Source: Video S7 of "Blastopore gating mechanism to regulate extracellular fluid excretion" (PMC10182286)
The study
The authors use pressure microelectrodes, mechanical perturbation and imaging in early Xenopus laevis embryos to study how the blastopore, a slit at the posterior end flanked by thick tissue bands (circumblastoporal collars, CBCs), holds back or releases the fluid of the archenteron cavity.

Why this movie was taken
It documents a force measurement, in two parts with title cards. Part 1, probe calibration: 20 nL volumes of silicone oil are added repeatedly, up to 400 nL, to the tip of a horizontal 30 µm tungsten wire (probe on the right). Part 2: embryos at stage 18 (upper, "St.18") and stage 20-21 (lower, labelled "St.20"), posterior side up in an agarose hollow. A wire is inserted into each side of the slit; only the pulling probe is moved, horizontally, and bending of the measuring probe gives the force. Archenteron fluid is pre-labelled with phenol red, so leaking dye reports opening. Black and red arrowheads are not explained; they probably mark probe tip positions. Stereomicroscope colour images; no timing or scale given.

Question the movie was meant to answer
How does the wire deflect under known load, and how much force is needed to open the blastopore at each stage?

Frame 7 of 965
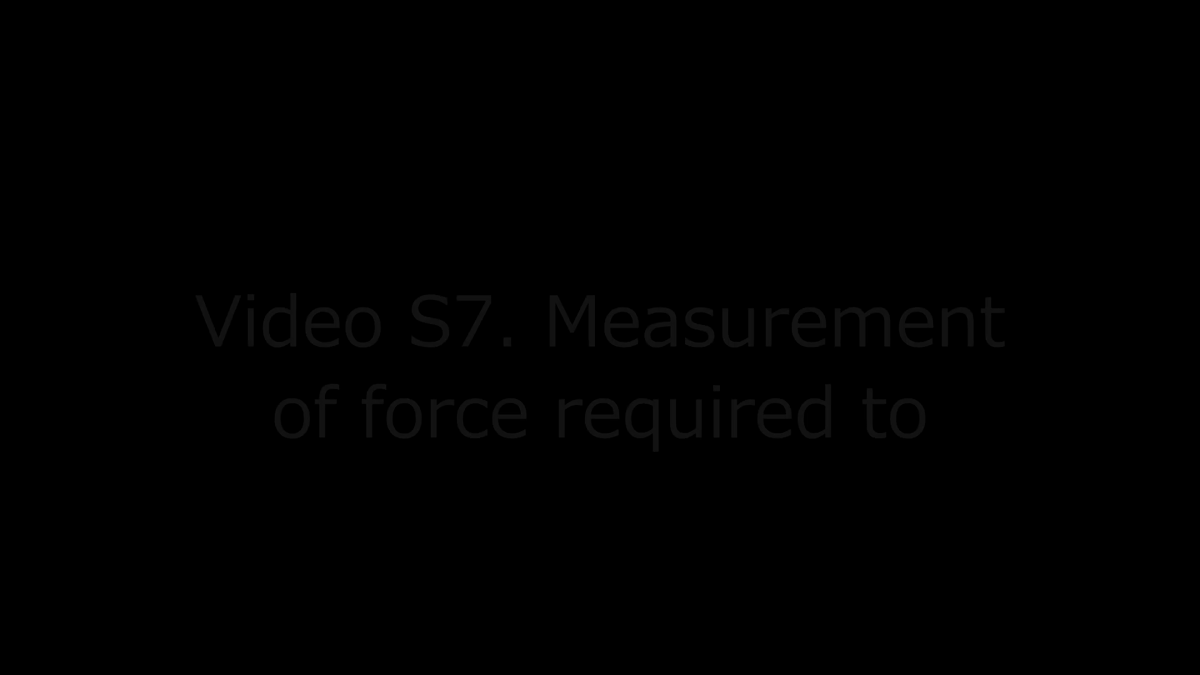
The blastopore of a Xenopus neurula is the posterior outlet of the archenteron, the fluid-filled cavity that gastrulation leaves inside the embryo. By stages 18 to 21, as the neural folds close, it has narrowed to a slit between two thick tissue bands, the circumblastoporal collars. In the authors' account, the slit works as a gate: the collars hold the cavity fluid in under pressure and sometimes let it out. Cohesion and stiffness of the collars, perhaps with active actomyosin tension, probably resist opening, while fluid pressure pushes outward; this movie alone cannot separate those contributions.

The experiment will ask how hard the lips must be pulled before the gate gives way. One wire pulls on one side of the slit, and the tissue passes that load to a second wire, whose bending reports force once calibrated with known oil volumes. Phenol red in the archenteron fluid will show when the seal actually leaks, which is distinct from the lips merely deforming. Comparing stage 18 with stage 20-21 tests whether the closure's strength changes as development proceeds.

No embryo or probe is visible yet: the frame holds only a fading-in title, so the blastopore's resting state remains unknown.

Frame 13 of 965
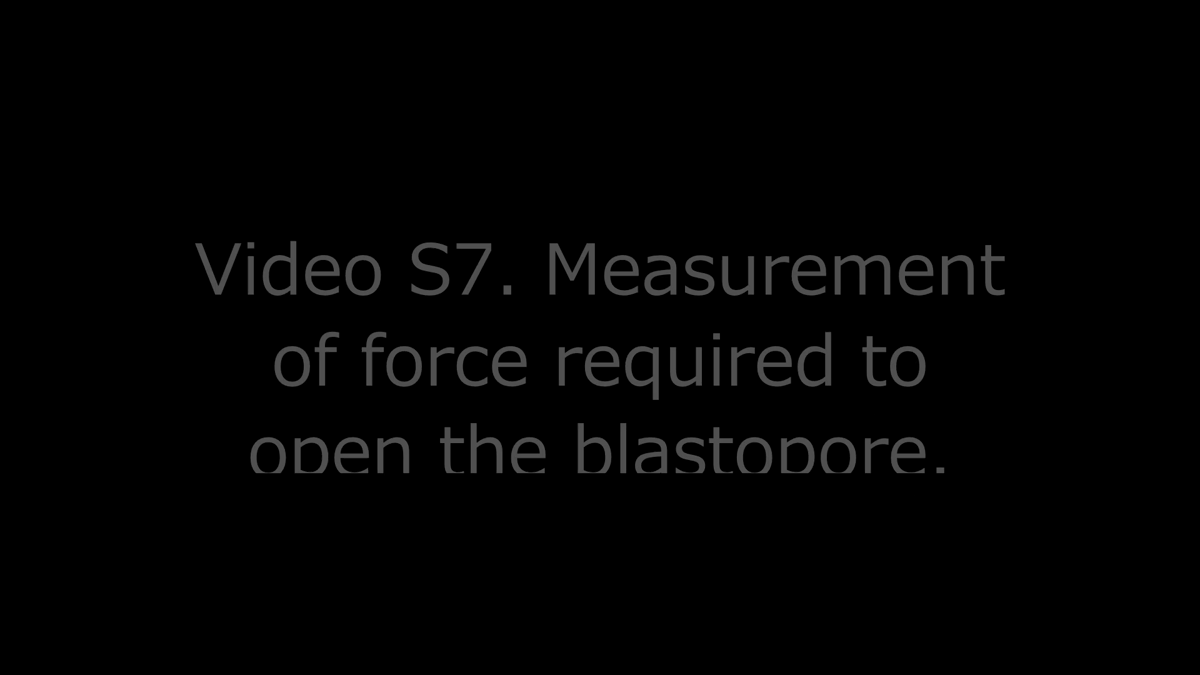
No embryo, probe or fluid has appeared yet, so the blastopore's behaviour is still unobserved; the title has only become readable as "Measurement of force required to open the blastopore."

That wording sets the quantity to look for: an opening threshold, the load at which the circumblastoporal collars stop holding their two faces together. Such a threshold is a property of the whole closure rather than of one molecule. It would probably combine cell–cell adhesion and tissue stiffness in the collars with any active contraction around the slit, minus whatever help the archenteron's fluid pressure gives to the pull. It may also depend on how fast the probe moves, because embryonic tissues are generally viscoelastic and tend to resist a quick pull more than a slow one. With no time scale supplied, that dependence will be hard to judge here.

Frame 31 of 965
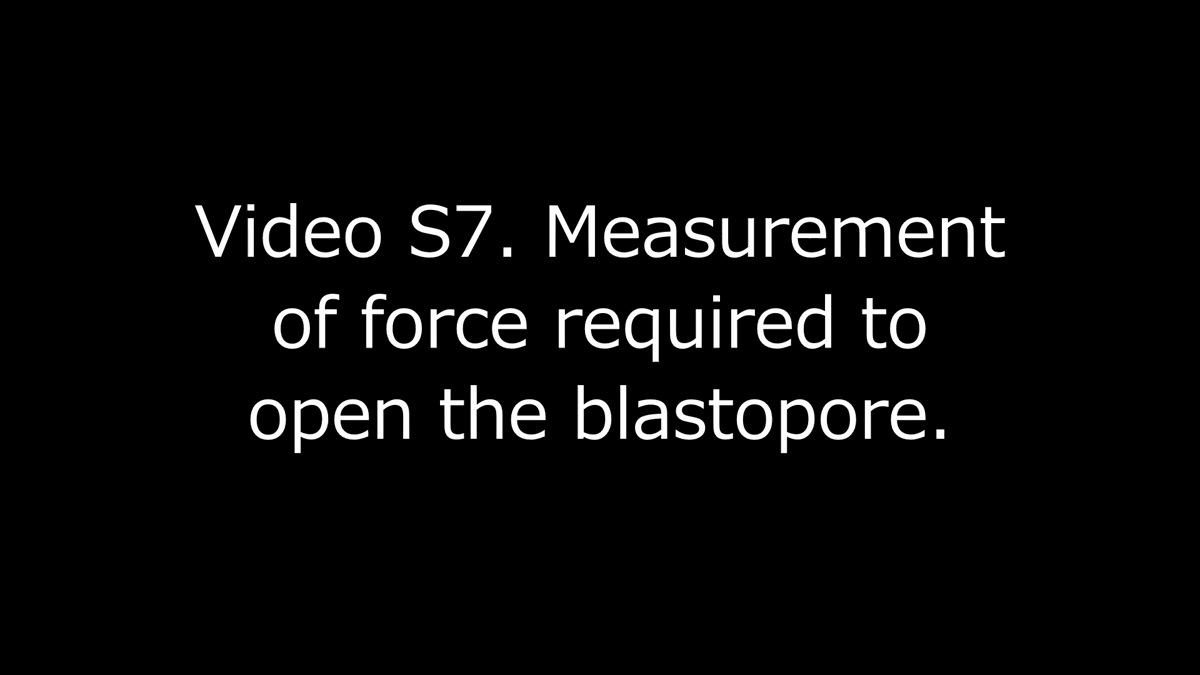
The blastopore has still not been shown: only the title has reached full brightness, so this interval says nothing about how the collars behave or how strongly they hold.

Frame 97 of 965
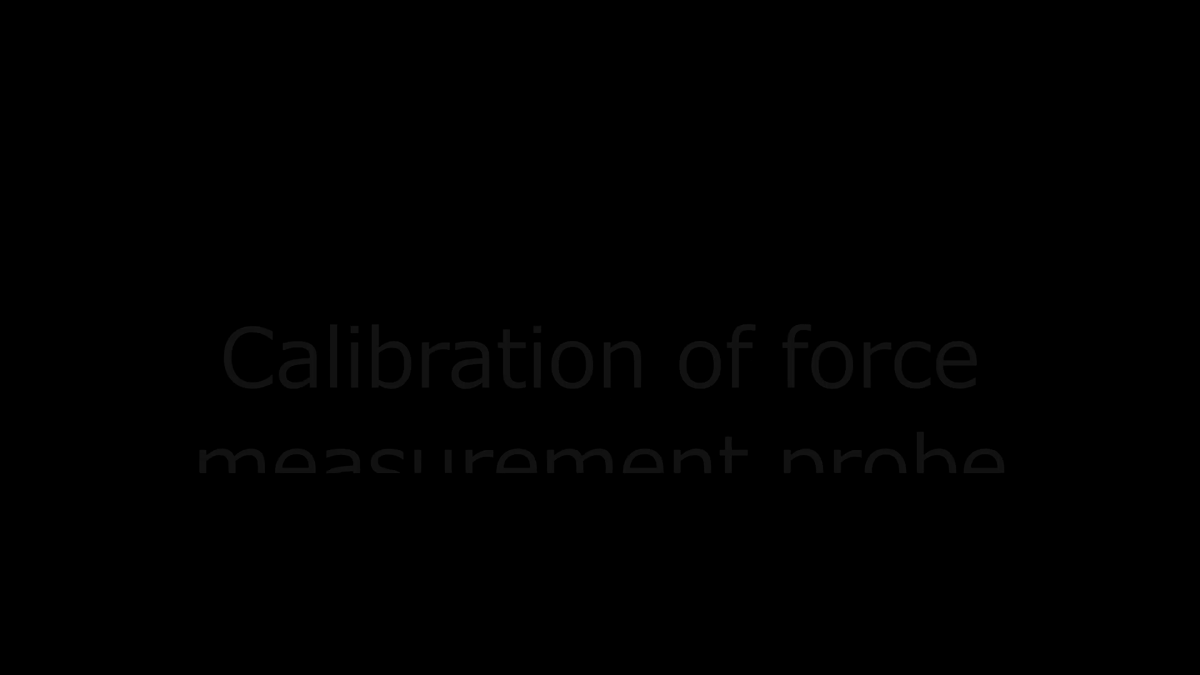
The embryo is still absent, so the blastopore has not been tested yet; the dim new title, "Calibration of force measurement probe", turns first to the wire that will later sense the collars' resistance.

Calibration matters to the biology because the collars' resistance will be read only as bending of this wire. For small bends, an elastic wire should deflect in proportion to the load at its tip, so known weights of oil can convert displacement into force. If the silicone oil has a typical density just below that of water and hangs in air, each 20 nL would add roughly 0.2 µN, and 400 nL nearly 4 µN. The authors therefore probably expected the blastopore to resist with forces on the order of micronewtons. That is an inference from the planned loads; no deflection has been shown so far.

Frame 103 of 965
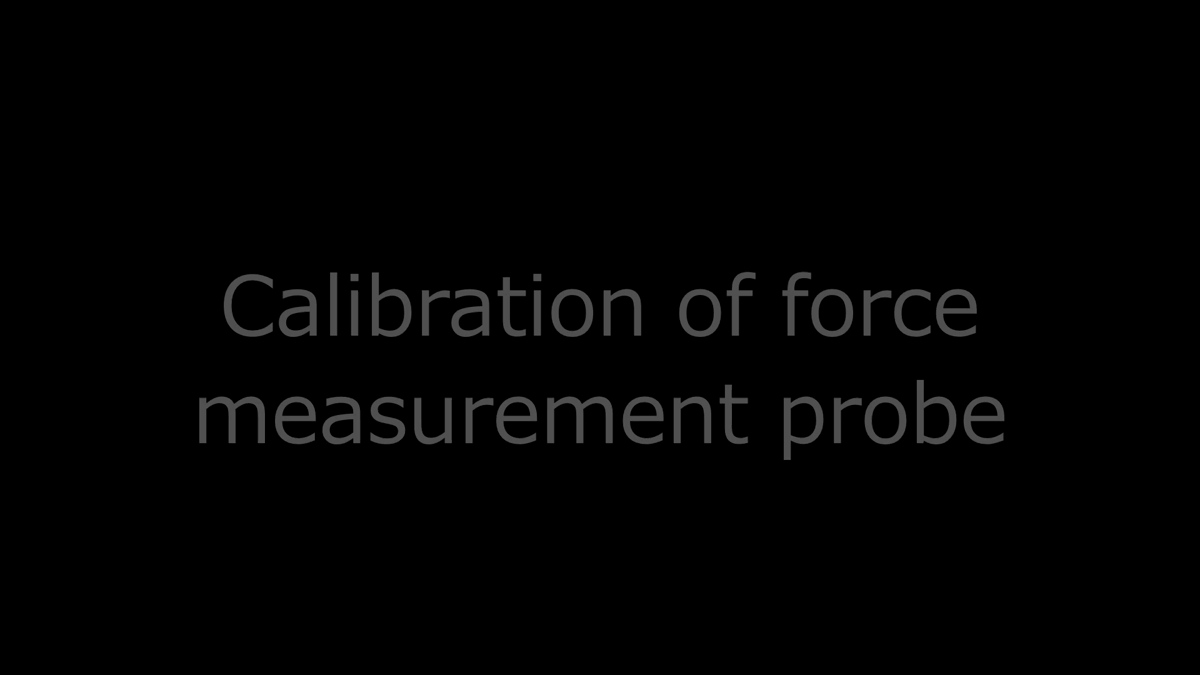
The collars and the measuring wire are both still unseen. Only the calibration title has brightened, so this interval adds nothing about how firmly the blastopore is held shut or how far the wire bends under load.

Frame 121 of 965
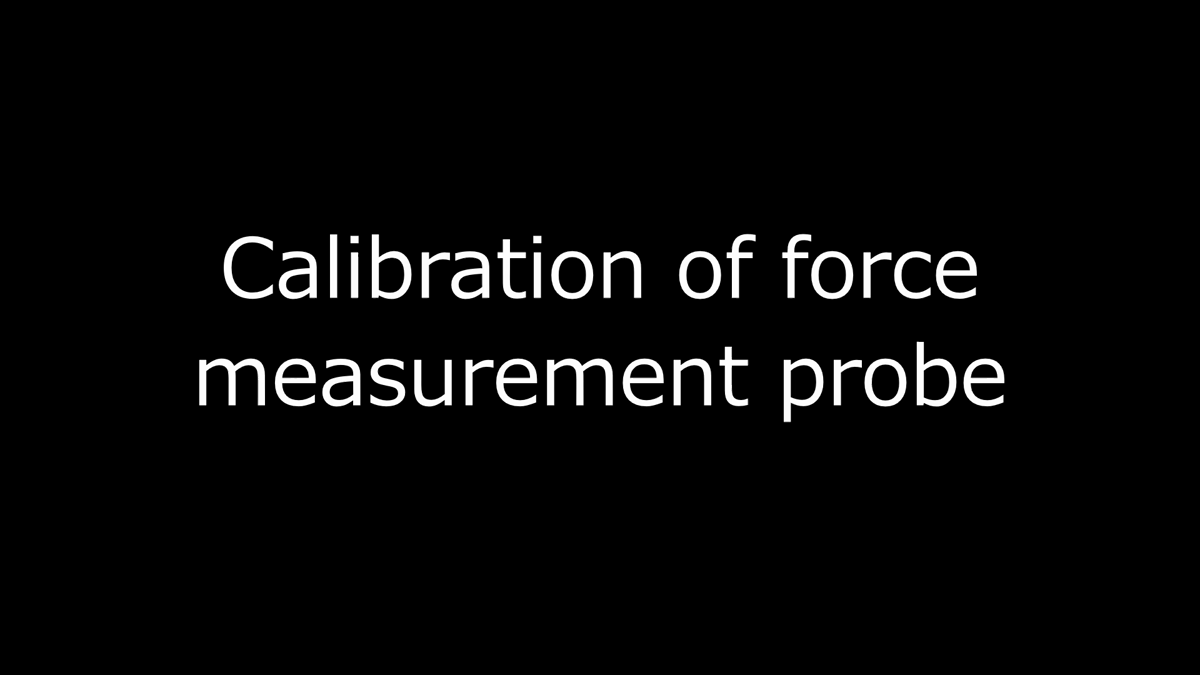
The blastopore and the measuring wire remain out of view; the calibration title has simply reached full brightness, so neither the collars' resistance nor the wire's stiffness has been tested yet. The coming oil-loading sequence can establish only how the wire responds to a known weight. Whatever the collars contribute, whether adhesion, passive stiffness or active tension, must wait for the embryo recordings.

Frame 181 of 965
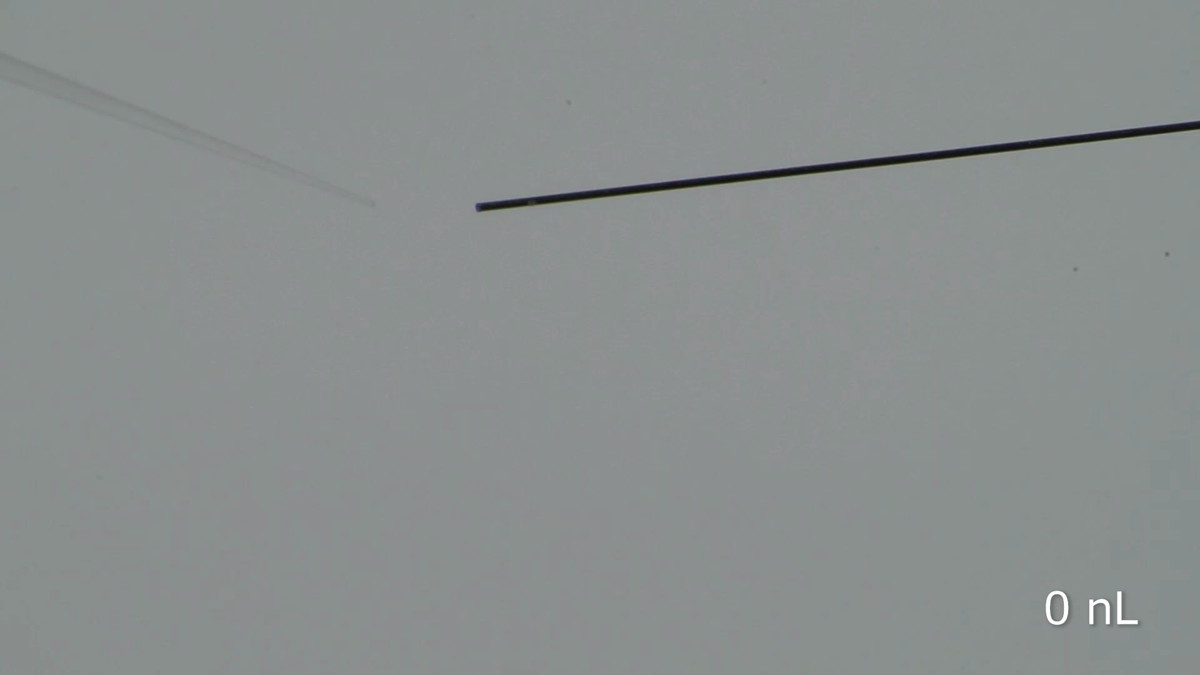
The measuring wire is now in view, bare at "0 nL", so this is the unloaded position from which the collars' pull will later be read. The wire runs nearly straight and slopes slightly down to its free tip. With no oil on it, that slope is probably how it was mounted, with perhaps a little sag under its own weight, and should not be counted as deflection. The faint tapered glass needle facing the tip, still separated from it, is probably the pipette that will deliver the oil.

Gravity will load this wire downward, whereas the blastopore lips will load theirs sideways. The calibration should still carry over, because a round wire bends about equally in every direction. At 30 µm, the wire is roughly as wide as one or two neurula cells, so in the embryo it will probably test the collar as a tissue rather than single cell contacts. No embryo has appeared yet.

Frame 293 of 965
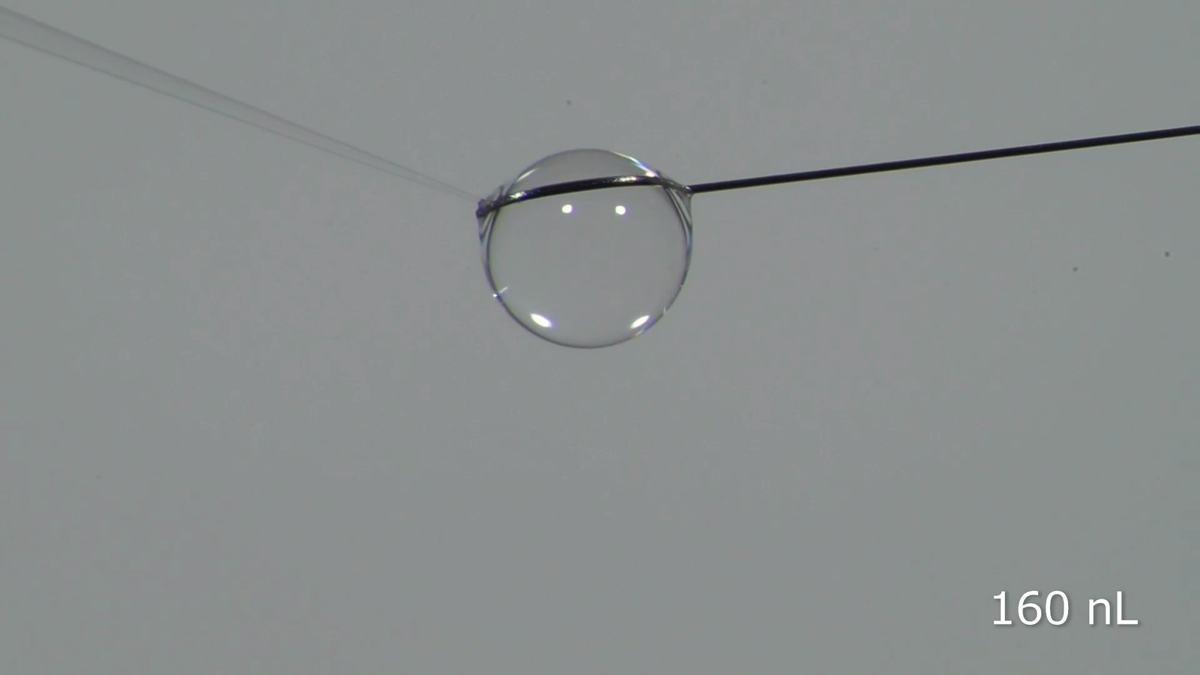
The force sensor for the blastopore is now carrying load, and it yields only slightly: by 120 nL the tip of the wire has sagged by roughly its own width, about 30 µm. If the oil is slightly less dense than water, that load is just over 1 µN, so each micrometre of bending would report roughly 0.03 to 0.04 µN from the collars. This is a rough estimate; the authors' own calibration takes precedence.

The sag builds gradually with added oil, and the wire outside the drop stays nearly straight, as expected for gentle elastic bending spread along its length. The strong curve inside the drop is mostly refraction. At 160 nL the tip sits slightly higher, but the pipette is touching it and probably supports it, so that position should not be read as stiffening. The drop also hangs behind the tip, whereas the collars will probably push nearer the end. The blastopore is still untested.

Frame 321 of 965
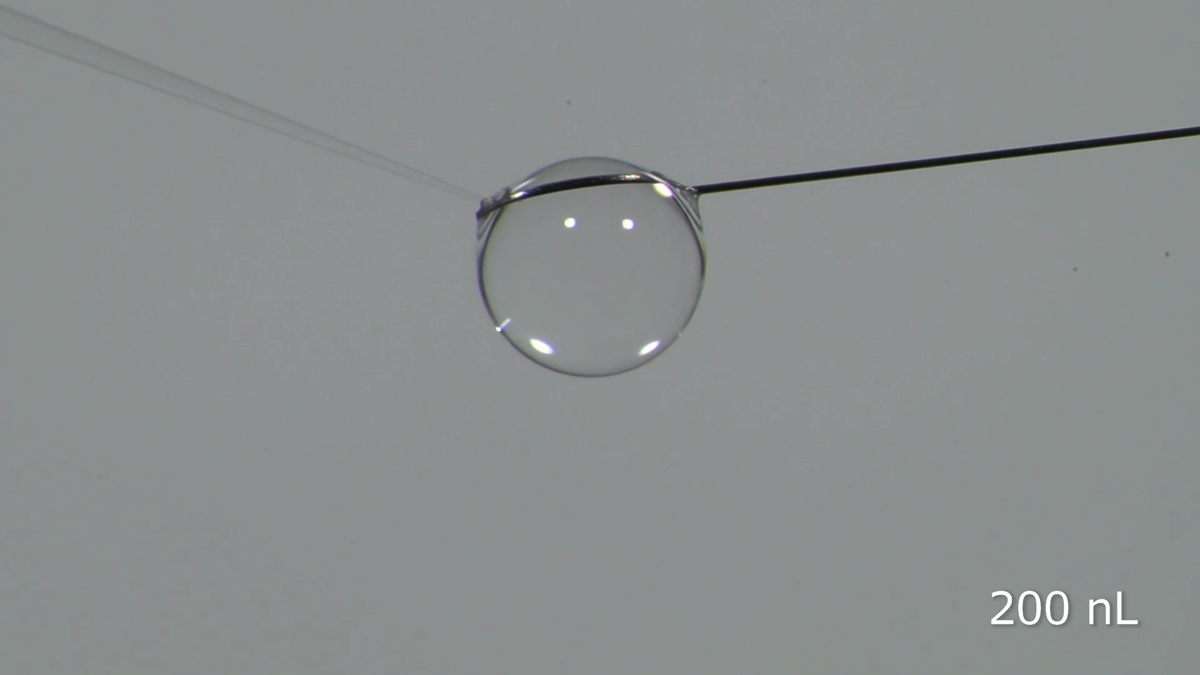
The wire that will report the collars' resistance is being brought to half its planned load, but it is not there yet. The label already reads 200 nL, roughly 1.9 µN on the earlier density guess, while the drop is only about 1% wider than at 180 nL; a full dose would widen it by 3 to 4%, so only part of the tenth dose has arrived. The wire still behaves like a soft spring. Each time the pipette pulls away, at 160 and again at 180 nL, the tip drops by about its own width; when the pipette returns, the tip rises again. This supports the earlier suspicion that contact holds the wire up, probably through capillary attraction to the oil, so the raised tip now is not a valid reading.

Between the two free positions, the extra 20 nL lowers the tip by only about 5 µm. Differences of about 0.2 µN between blastopores would therefore be hard to judge by eye. At 180 nL the free tip holds steady briefly, with no visible creep, so later slow changes in bending would more likely come from the tissue. The blastopore remains unseen.

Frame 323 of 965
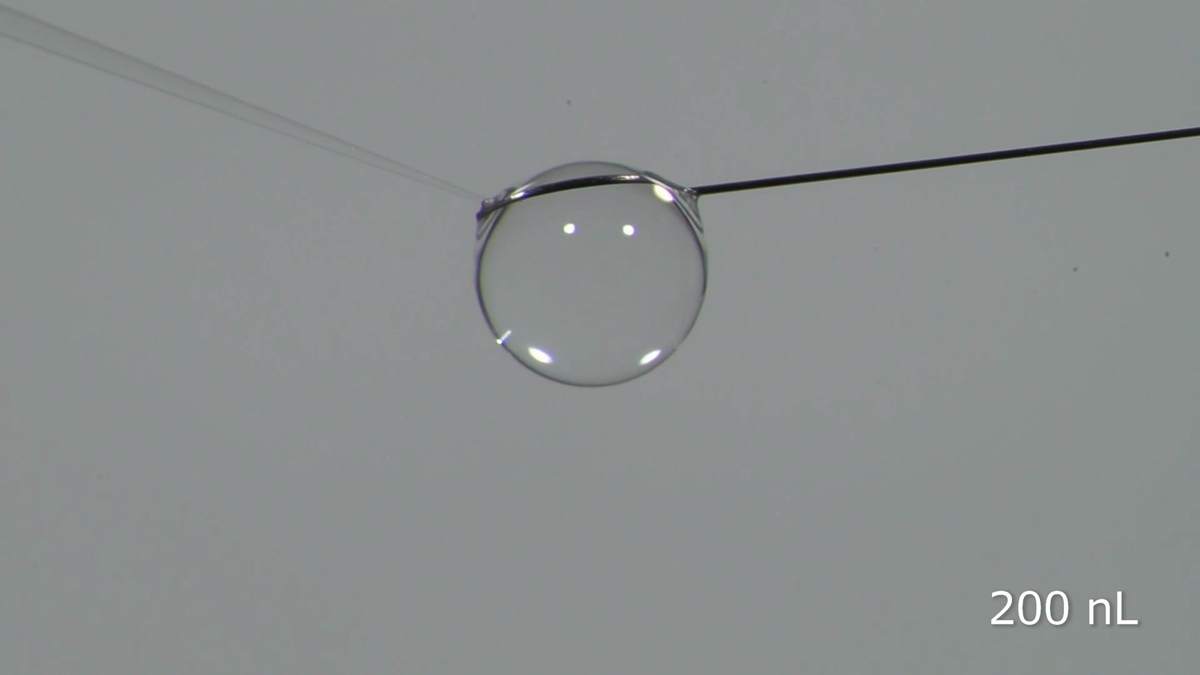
The measuring wire is receiving most of its tenth dose of oil and bends a little further under it. The drop widens by between 1 and 2% and its lower edge descends, as expected if a large part of a 20 nL dose has just flowed in. The exposed wire beside the drop sinks by about 3 µm, close to what the same oil would produce on a free wire. The pipette, still touching the tip, therefore seems to hold the wire up with a roughly constant lift rather than to take over the added weight.

The tip is still higher than it was when free at 180 nL, so this is not yet a calibrated position. Only the position once the pipette withdraws can be matched to a known force and used later to read the collars' resistance. The blastopore itself remains unseen and untested.

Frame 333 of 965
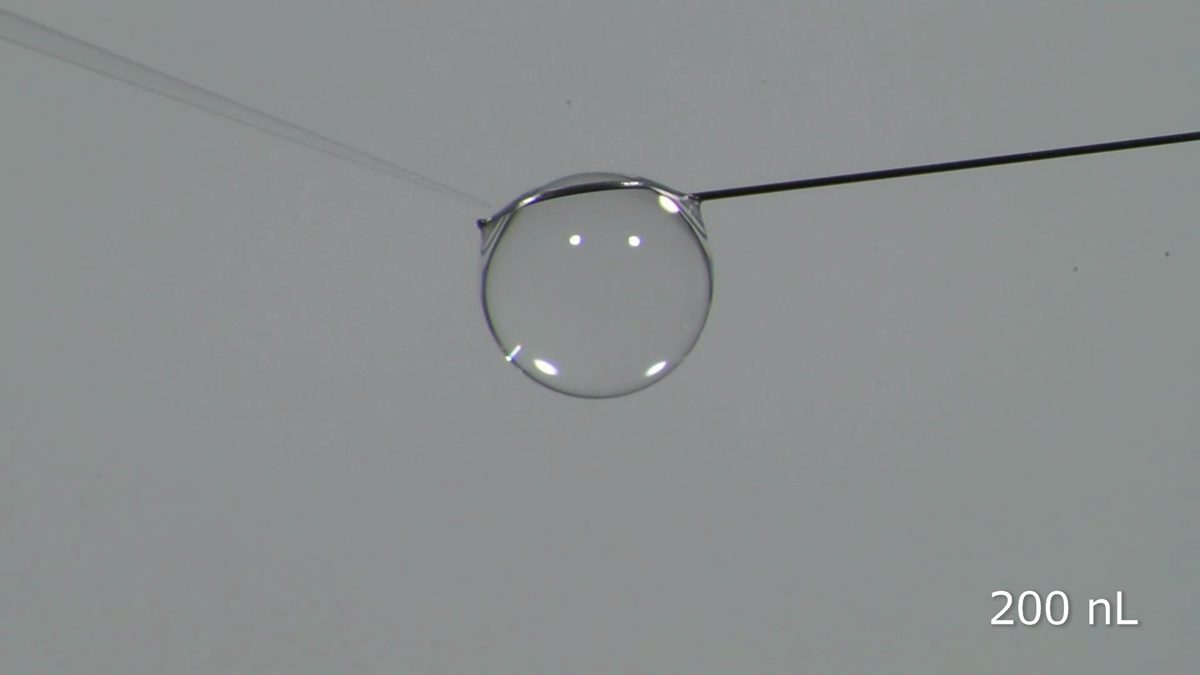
The measuring wire now carries its full 200 nL load unaided, roughly 1.9 µN on the earlier density guess, so this is the first usable reading at that load. When the pipette lets go, the tip drops by about its own width and then stays nearly level while free. The visible shaft also descends, less than the tip, as expected if bending is spread along a longer elastic wire. This strengthens the capillary-support explanation: the drop keeps its width during the fall, so the tenth dose was essentially complete beforehand and lost support rather than added oil explains the fall.

The drop shifts slightly back along the wire on release, marginally shortening the load's lever arm. By the end the pipette is close to the tip again but has not lifted it. The quick settling suggests that slow drift during the embryo test would probably come from the collars rather than the sensor. The blastopore remains unseen.

